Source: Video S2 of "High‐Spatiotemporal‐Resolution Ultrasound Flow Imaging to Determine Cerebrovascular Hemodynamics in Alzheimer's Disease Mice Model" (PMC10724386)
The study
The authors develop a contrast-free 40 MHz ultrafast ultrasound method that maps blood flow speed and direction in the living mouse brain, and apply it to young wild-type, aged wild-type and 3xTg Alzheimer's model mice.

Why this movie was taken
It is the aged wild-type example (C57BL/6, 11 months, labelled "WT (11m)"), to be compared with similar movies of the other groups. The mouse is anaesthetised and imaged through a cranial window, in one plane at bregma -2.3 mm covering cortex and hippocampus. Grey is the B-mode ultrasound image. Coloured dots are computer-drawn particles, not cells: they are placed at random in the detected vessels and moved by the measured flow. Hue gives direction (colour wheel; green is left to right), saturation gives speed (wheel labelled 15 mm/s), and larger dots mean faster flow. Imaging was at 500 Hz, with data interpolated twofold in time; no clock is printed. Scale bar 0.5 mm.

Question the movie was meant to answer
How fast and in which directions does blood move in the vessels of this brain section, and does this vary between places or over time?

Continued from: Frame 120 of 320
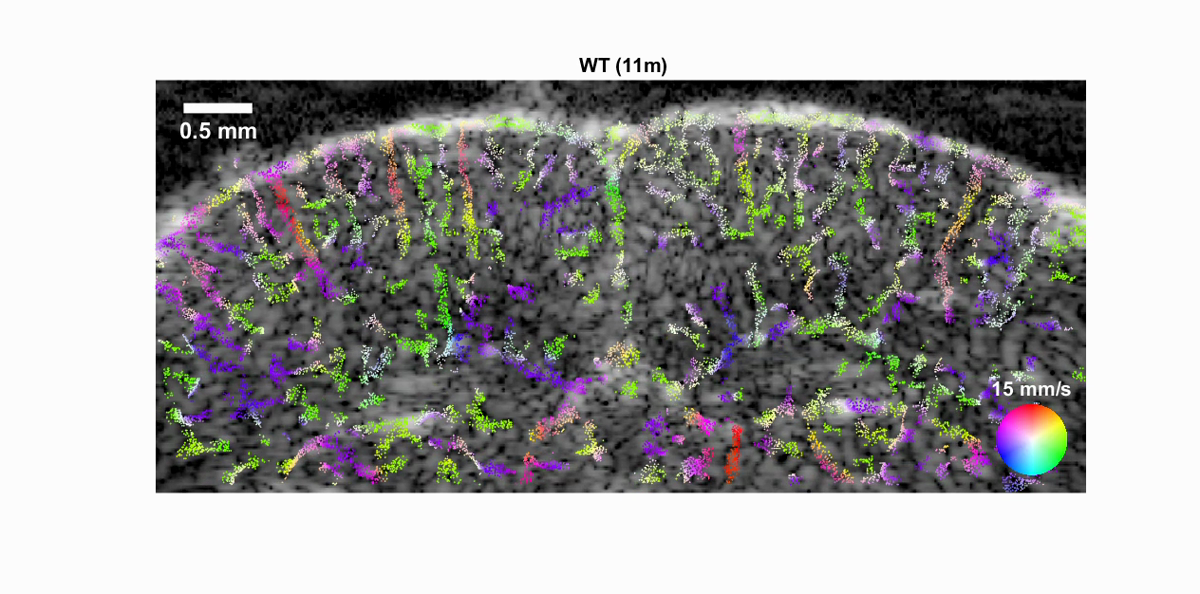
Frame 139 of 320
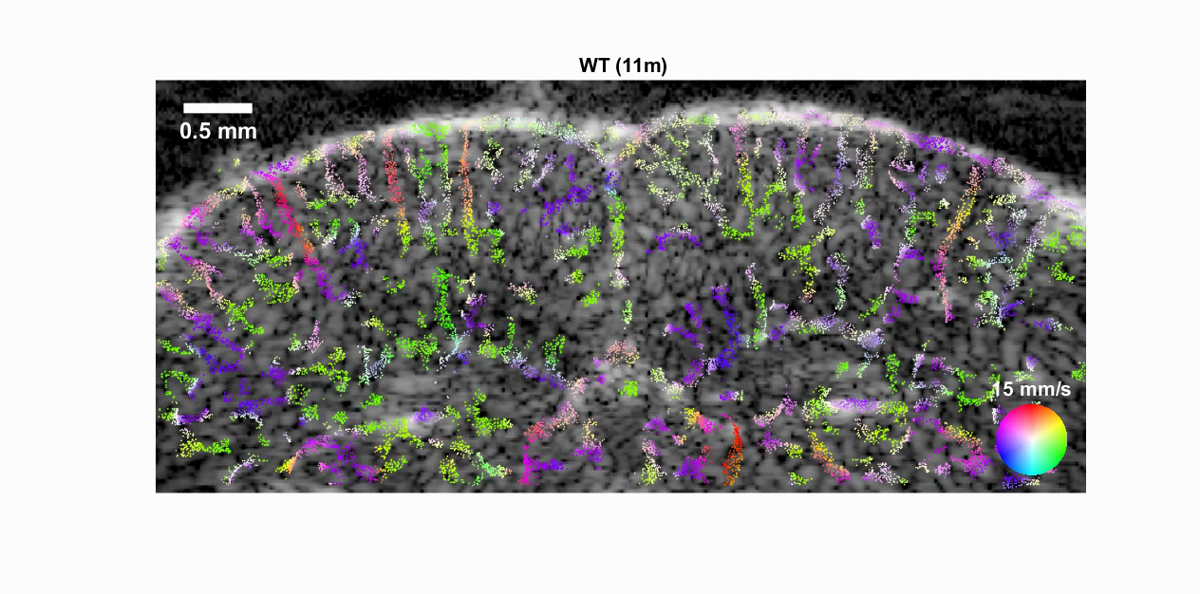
Flow reaches a fast plateau in the cortex of both hemispheres, with no further general rise. Average cortical speed holds near 6.4 mm/s in the first hemisphere and still creeps up, from 4.7 to 5.4, in the second, while upward flow in ascending vessels levels off.

Hippocampal flow changes mainly in its sideways reading. The first hemisphere's oblique segment, which had recovered flow away from the midline, pales and tips weakly the other way, mostly in the second half of the interval; its slight downward component holds, so this does not show that its blood slowed. In the second hemisphere, the oblique stream toward the midline stays fast and a neighbouring branch strengthens, while the horizontal vessel beside it gradually loses rightward flow, ending almost neutral.

Outward readings therefore weaken on both sides of the midline. Tissue moving inward is not the cause: the tissue in the grey image shifts by less than about 3 µm in these 24 ms, roughly 0.1 mm/s, against changes of several mm/s. Sideways estimation error or overlapping vessels is more likely.

The large oblique venules remain strong. The middle of the first hemisphere's venule swings partly back toward its own axis, suggesting its earlier tilt was a transient bias.

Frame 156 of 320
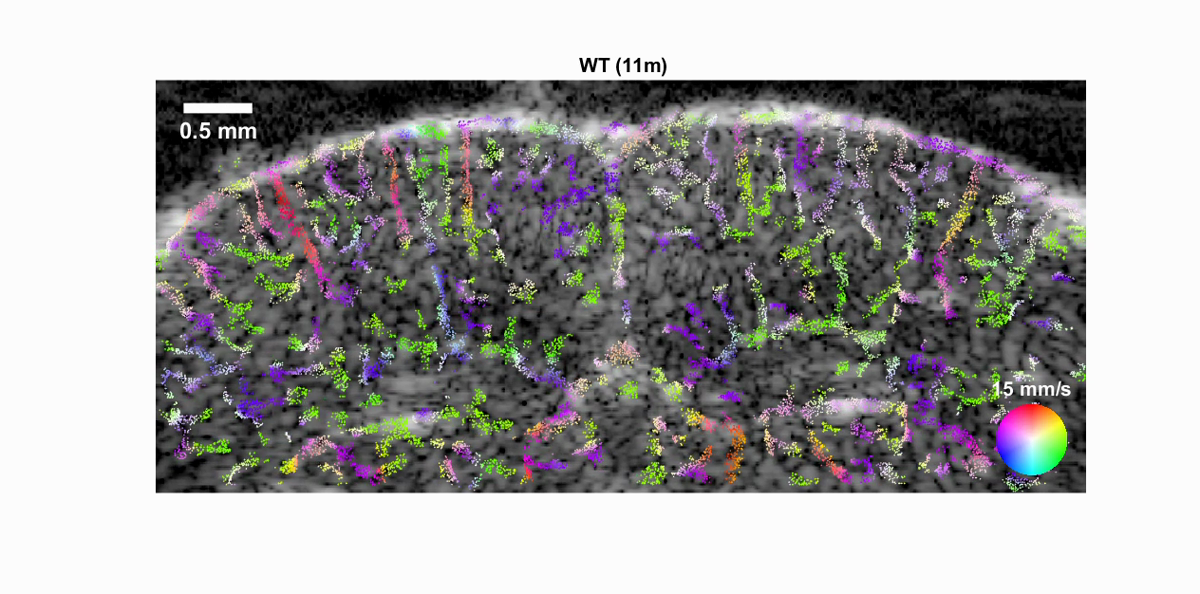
The fast plateau holds while sideways readings turn outward on both sides of the midline. Ascending vessels carry blood upward as fast as before or slightly faster, and cortical speeds hardly change. In the second hemisphere, the nearly neutral horizontal vessel regains rightward flow first, and the lateral cortical stream swings from leftward to rightward. The oblique hippocampal stream toward the midline then pales steadily, so its fast phase has ended. In the first hemisphere, a vertical vessel that read almost sideways swings through downward to down-and-left, while two medial cortical risers tilt leftward.

Blood cannot repeatedly change course in fixed vessels. Pulse-driven tissue movement is too small: the vertical vessel's sideways reading changes by more than 10 mm/s in about 21 ms, which tissue could match only by shifting some 100 µm, and the grey image shows shifts of a few micrometres at most. Error in the sideways estimate or overlap is the likelier cause, and leftward flow weakening at the first hemisphere's lateral edge does not fit a clean mirrored movement anyway.

Through this swing the vertical vessel's downward component stays near 2-3 mm/s, so descending flow, perhaps supply toward the hippocampus, is the plausible true direction. The large venules keep draining strongly.

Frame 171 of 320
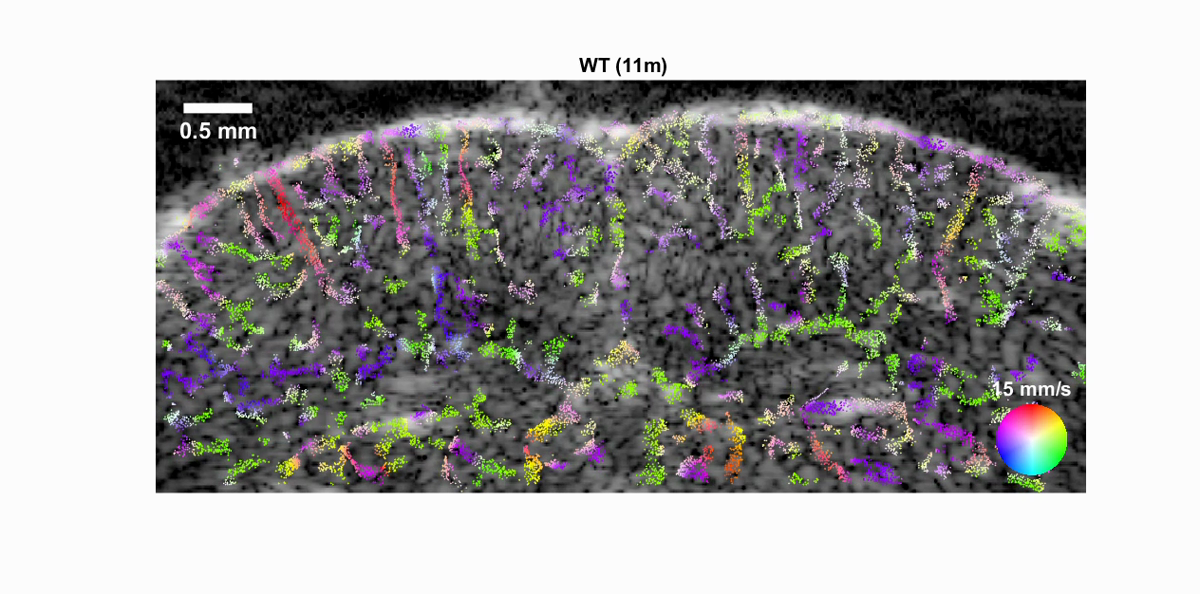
The fast phase starts to end: upward flow in ascending vessels peaks around the middle of the interval, while cortical speed begins to fall in both hemispheres and descending flow has already weakened (about 1.6 to 1.2 mm/s). Sideways readings at the hippocampal level keep shifting outward. In the first hemisphere, the vertical vessel above the hippocampus gains a strong leftward component early and broadens, a leftward patch beside it strengthens, and some leftward flow recovers along the lateral edge. In the second, the horizontal vessel builds into a fast, nearly continuous rightward stream.

Deeper segments partly do the opposite. A medial trunk in the first hemisphere swings from upward to up and toward the midline, while leftward, inward flow strengthens at two deep sites in the second. About 19 ms has passed. Tissue in the grey image moves far too little to produce such readings, so sideways estimation error or overlap probably dominates.

The vertical vessel still reads downward beneath its large sideways component, so a descending supply vessel remains plausible. The first hemisphere's large oblique venule still drains strongly near the pia, but its deep end pales.

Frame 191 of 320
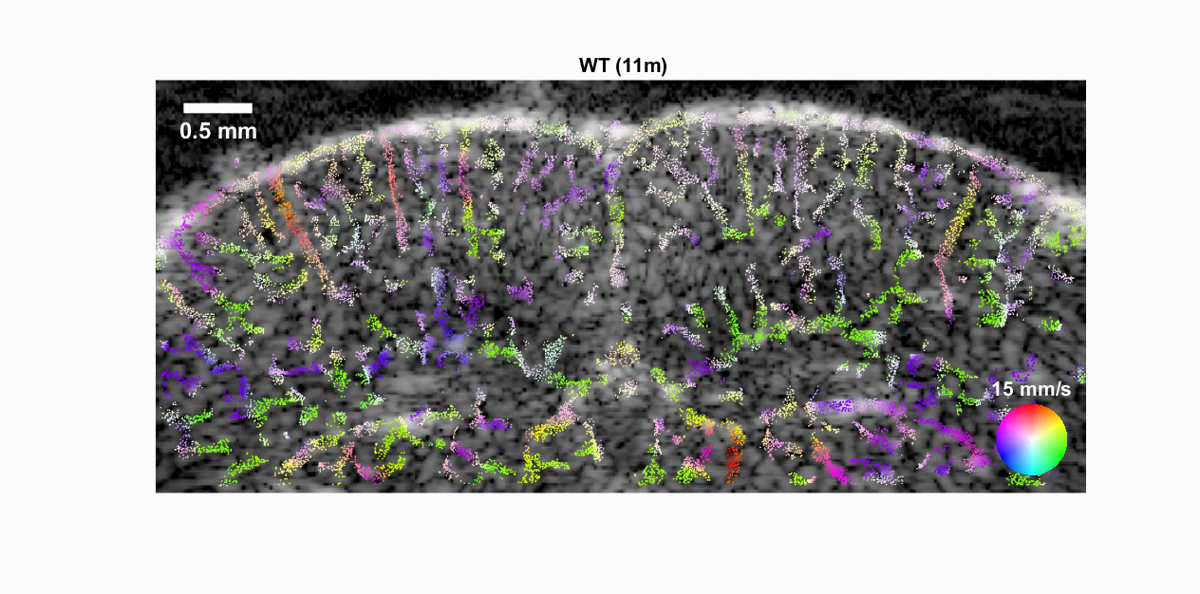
Flow now slows across the cortex of both hemispheres, the end of the fast plateau. Average cortical speed falls from about 5.8 to 4.4 mm/s in the first hemisphere and from 4.8 to 3.7 in the second, and upward flow in ascending vessels drops clearly in the first hemisphere. The large oblique venule there loses colour strength but still drains upward. Over about 25 ms, a falling phase after the earlier shared rise fits a pulse better than any change in vessel calibre.

The sideways readings also change. In the cortex of both hemispheres they shift rightward: the first hemisphere's venule tilts toward the midline again, off its axis. The vertical vessel above its hippocampus pales and thins, and leftward segments below it break up. In the second hemisphere, the oblique stream toward the midline dies away and gives way to rightward flow, while the horizontal vessel stays fast and its lateral branch fills in. Repeated off-axis tilting of a fixed vessel argues for a fluctuating bias in the estimate, not rerouted blood.

Deep in the second hemisphere, up-and-leftward streams instead strengthen and become continuous, so no single brain-wide shift explains everything.

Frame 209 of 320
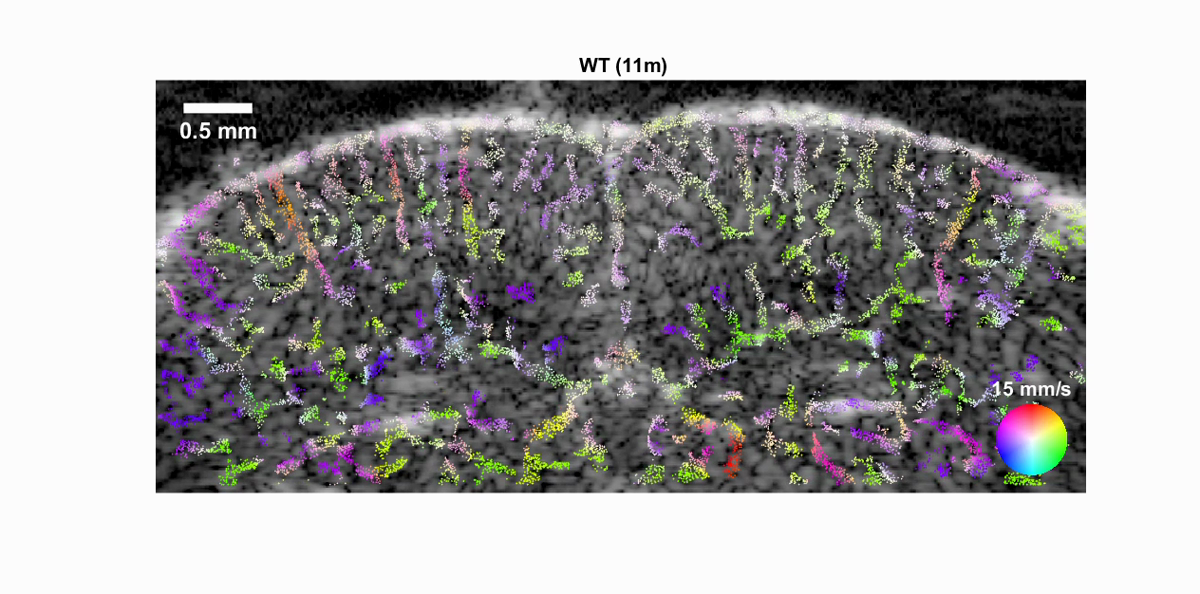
The cortical slowdown reaches its low point, and upward flow in ascending vessels settles at a level still above that before the rebound (about 3.0 mm/s in the first hemisphere, 3.7 in the second). The fast phase has therefore lasted roughly 100 ms and ended in both hemispheres.

Sideways readings swing leftward mainly in the first hemisphere. The deep half of its large oblique venule turns up-and-leftward, back along its axis, up-and-leftward flow strengthens at the lateral edge, and deep flow goes from clearly rightward to slightly leftward. In the second hemisphere the cortex as a whole does not follow, although the deep end of its venule becomes more leftward and the lateral stream beside it turns leftward late on. The hippocampal horizontal vessel pales in its middle, so its fast phase is ending, and below it the leftward cluster and the broad leftward stream lose strength.

The first hemisphere's vertical vessel and nearby leftward patches also pale, opposite to the leftward trend around them, so local estimation error probably contributes along with true slowing. About 260 ms has passed: one shared rise and fall, still without a second one that would show a rhythm.

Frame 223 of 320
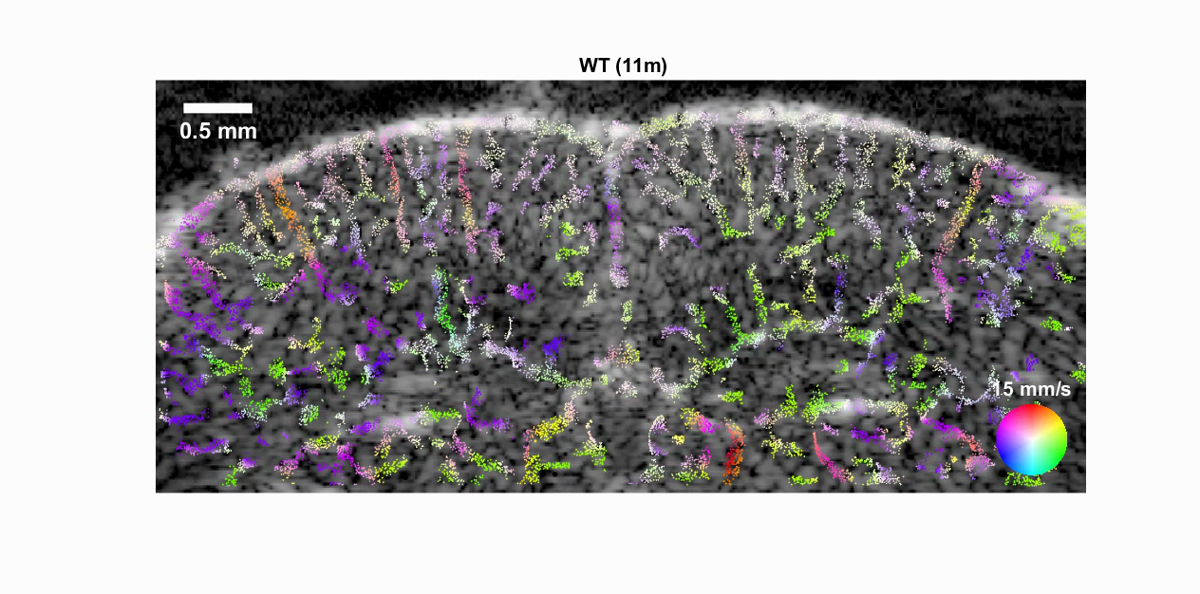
Speeds in the cortex stay low and steady while sideways readings below it turn further outward on both sides. In the first hemisphere, hippocampal and deep flow gain leftward components; in the second, the medial leftward cluster largely disappears and the broad deep leftward stream pales to near neutral with a slight rightward reading. In the cortex, leftward components grow instead: the midline vessel, pale before, builds strong leftward flow from about the middle of the interval, the deep end of the first hemisphere's oblique venule tilts further leftward, and a medial riser there loses the rightward component of its lower half.

About 18 ms has passed. None of these swings need be real: upward flow in ascending vessels hardly changes meanwhile, a vertical midline vessel cannot carry blood leftward, and tissue in the grey image shifts by only a few micrometres at most. Overlap or error in the sideways estimate is likely.

The vertical vessel above the first hippocampus runs against the trend, swinging step by step from down-and-left to mostly rightward. Its downward component persists throughout, which keeps descending supply plausible. The venules still drain strongly near the pia.

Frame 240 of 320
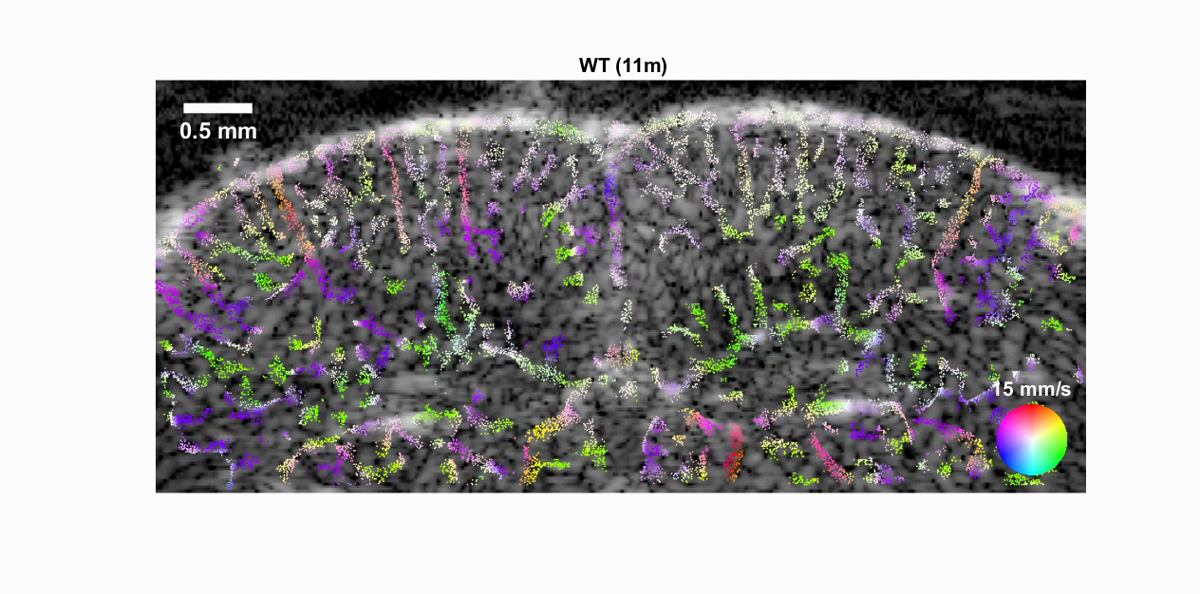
Upward flow in ascending vessels stays steady, while sideways readings break up into local changes. In the cortex, leftward components still grow in places: the upper midline vessel strengthens down-and-left while its lower part pales, the second hemisphere's lateral stream fills in leftward, and the rightward pial patch beside it fades from about midway. The first hemisphere's large oblique venule turns from up-and-rightward to nearly straight up near the pia, closer to its own axis, and still drains strongly.

Above the second hippocampus, a vertical vessel swings late from down-and-left to mostly rightward, as its counterpart in the first hemisphere did in the last interval. Blood cannot cross either vessel sideways, so overlap or error in the sideways estimate is the likely cause; both keep a downward component, so both may carry descending supply.

The outward pattern below the cortex is weakening on the first side, and the lateral end of the second hemisphere's horizontal vessel loses some rightward flow while deep patches gain leftward flow. First-hemisphere deep lateral flow also pales locally, possibly true slowing. About 21 ms has passed without another shared rise in speed.

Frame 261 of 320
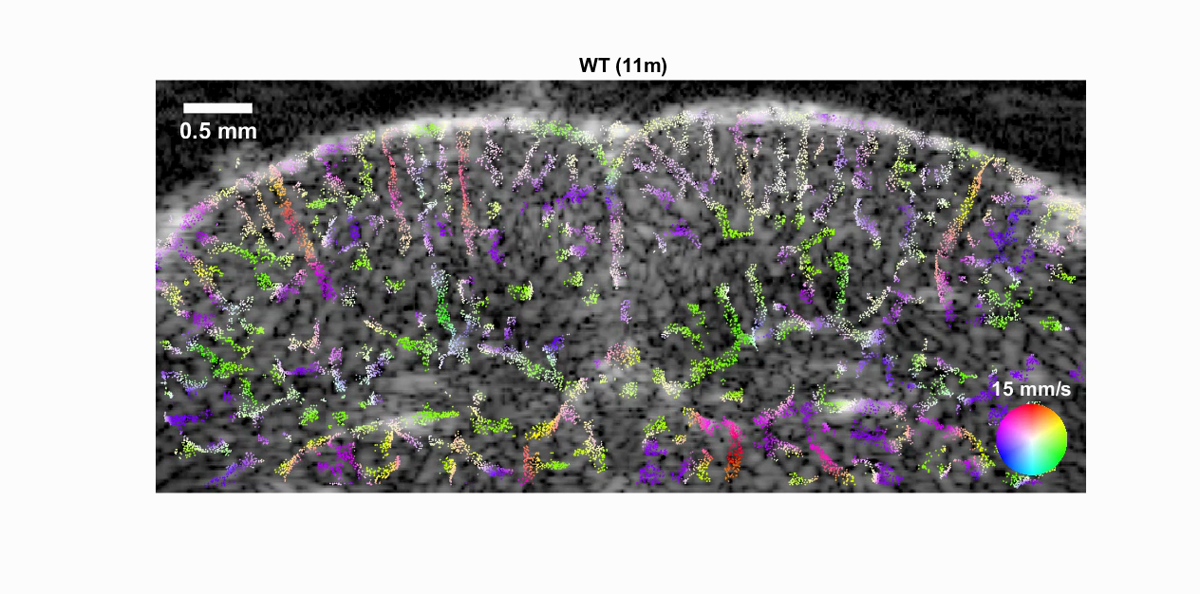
Sideways readings turn inward on both sides below the cortex, undoing the outward trend. In the first hemisphere, leftward flow at the lateral edge fades step by step and up-and-rightward flow appears nearby, and hippocampal and deep flow turn from leftward to rightward. In the second, deep leftward patches strengthen markedly and the horizontal vessel pales. Cortical vessels change individually: the upper midline vessel loses its leftward component as nearby pial flow strengthens rightward, the second hemisphere's venule gains rightward flow near the pia, and the lateral stream beside it pales slightly. The deep end of the first hemisphere's venule becomes narrower and a little more upward, nearer its axis.

About 26 ms has passed. Ascending flow stays almost constant on both sides, so the network is not speeding up or slowing down as a whole. Blood does not reverse in many fixed vessels at once, and tissue in the grey image hardly moves, so a fluctuating error in the sideways estimate, with overlap, is the likely source.

The first hemisphere's vertical vessel stays down-and-rightward, and both large venules still drain toward the pia, so the underlying routes look stable.

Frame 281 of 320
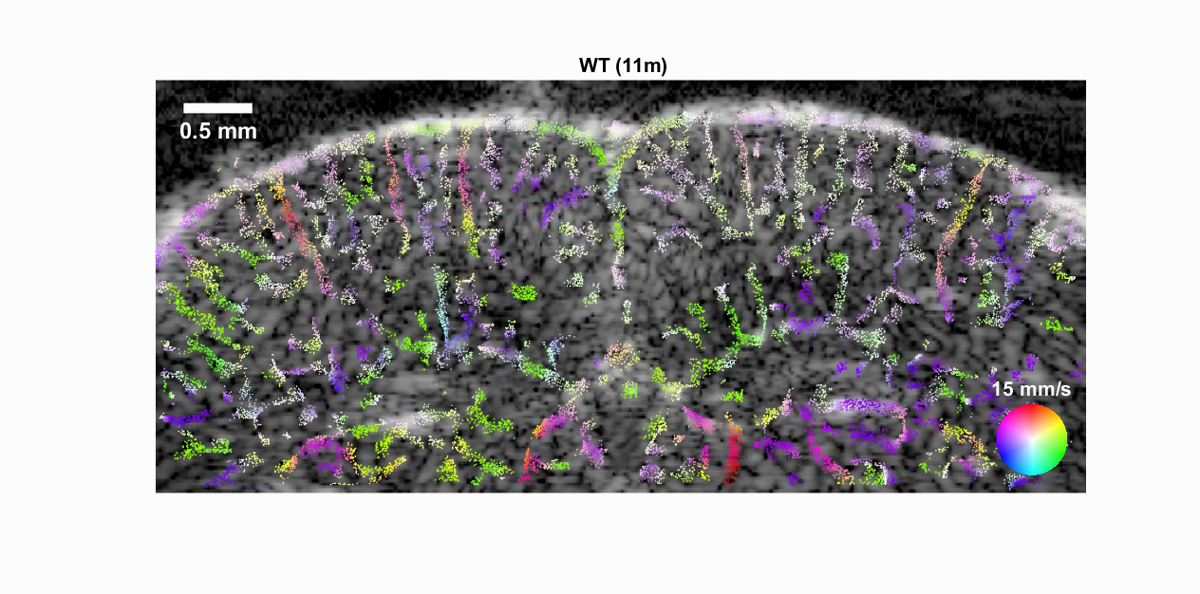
Sideways readings keep converging on the midline from both sides. In the first hemisphere, rightward flow along the lateral edge strengthens and broadens, mainly in the first half of the interval, and the lower part of a medial riser turns up-and-rightward. In the second, the lateral cortical stream consolidates leftward, the medial part of the horizontal vessel turns leftward, and deep leftward streams fill in. The second hemisphere's oblique hippocampal stream is an exception: it weakens slightly but still reads strongly rightward.

About 25 ms has passed. Opposite trends on the two sides look like tissue moving inward, but tissue in the grey image shifts by only about a micrometre or two, far too little. Upward flow in the ascending vessels barely changes as well. Leftward patches strengthen beside the first hemisphere's vertical vessel, so sideways estimation error or overlap is the likelier explanation. Inward readings also appeared near frame 139, about 180 ms earlier, but two episodes prove no rhythm.

The vertical vessel loses most of its sideways component and reads nearly straight down. This is the heading its axis allows, strengthening the case for descending supply. The large venules still drain upward.

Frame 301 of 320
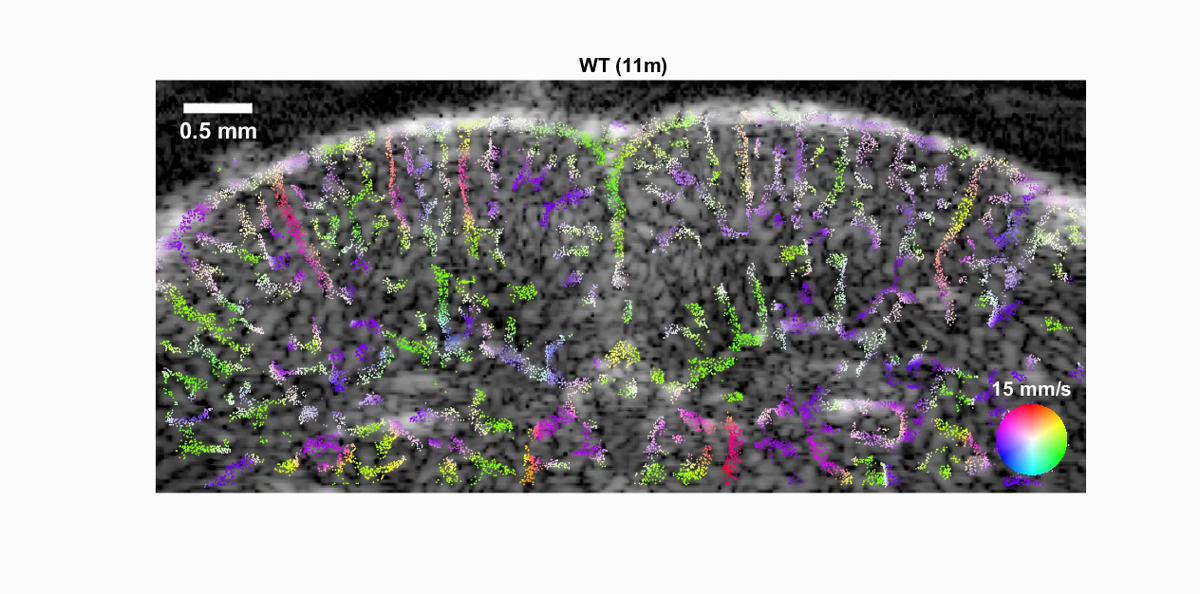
Cortical flow speeds up again, most in the first hemisphere. Average speed rises there from about 4.1 to 5.5 mm/s and in the second hemisphere from 3.2 to 4.0, and the midline vessel fills in with strong, mostly rightward flow. The gain is mainly sideways, however: upward flow in ascending vessels stays near its previous level, so this is weaker evidence for a new pulse than the earlier shared rise.

The oblique venule of the first hemisphere turns step by step to up-and-leftward, along its own axis, while broadening, nearby pial flow strengthens leftward, and the rightward stream at the lateral edge progressively thins. In the second hemisphere, the lateral cortical stream loses a little leftward strength and its venule tilts slightly more up-and-rightward, also along its axis. Both probably still drain toward the pia. These are outward changes, but the second hemisphere's cortex as a whole becomes slightly more leftward, and below the cortex readings still converge on the midline, so there is no clean outward swing.

Leftward flow grows around the second hemisphere's horizontal vessel, while rightward flow persists medial to it. The first hemisphere's vertical vessel again reads rightward, beginning in its upper half, with its downward component intact; descending supply therefore remains plausible. About 25 ms has passed.

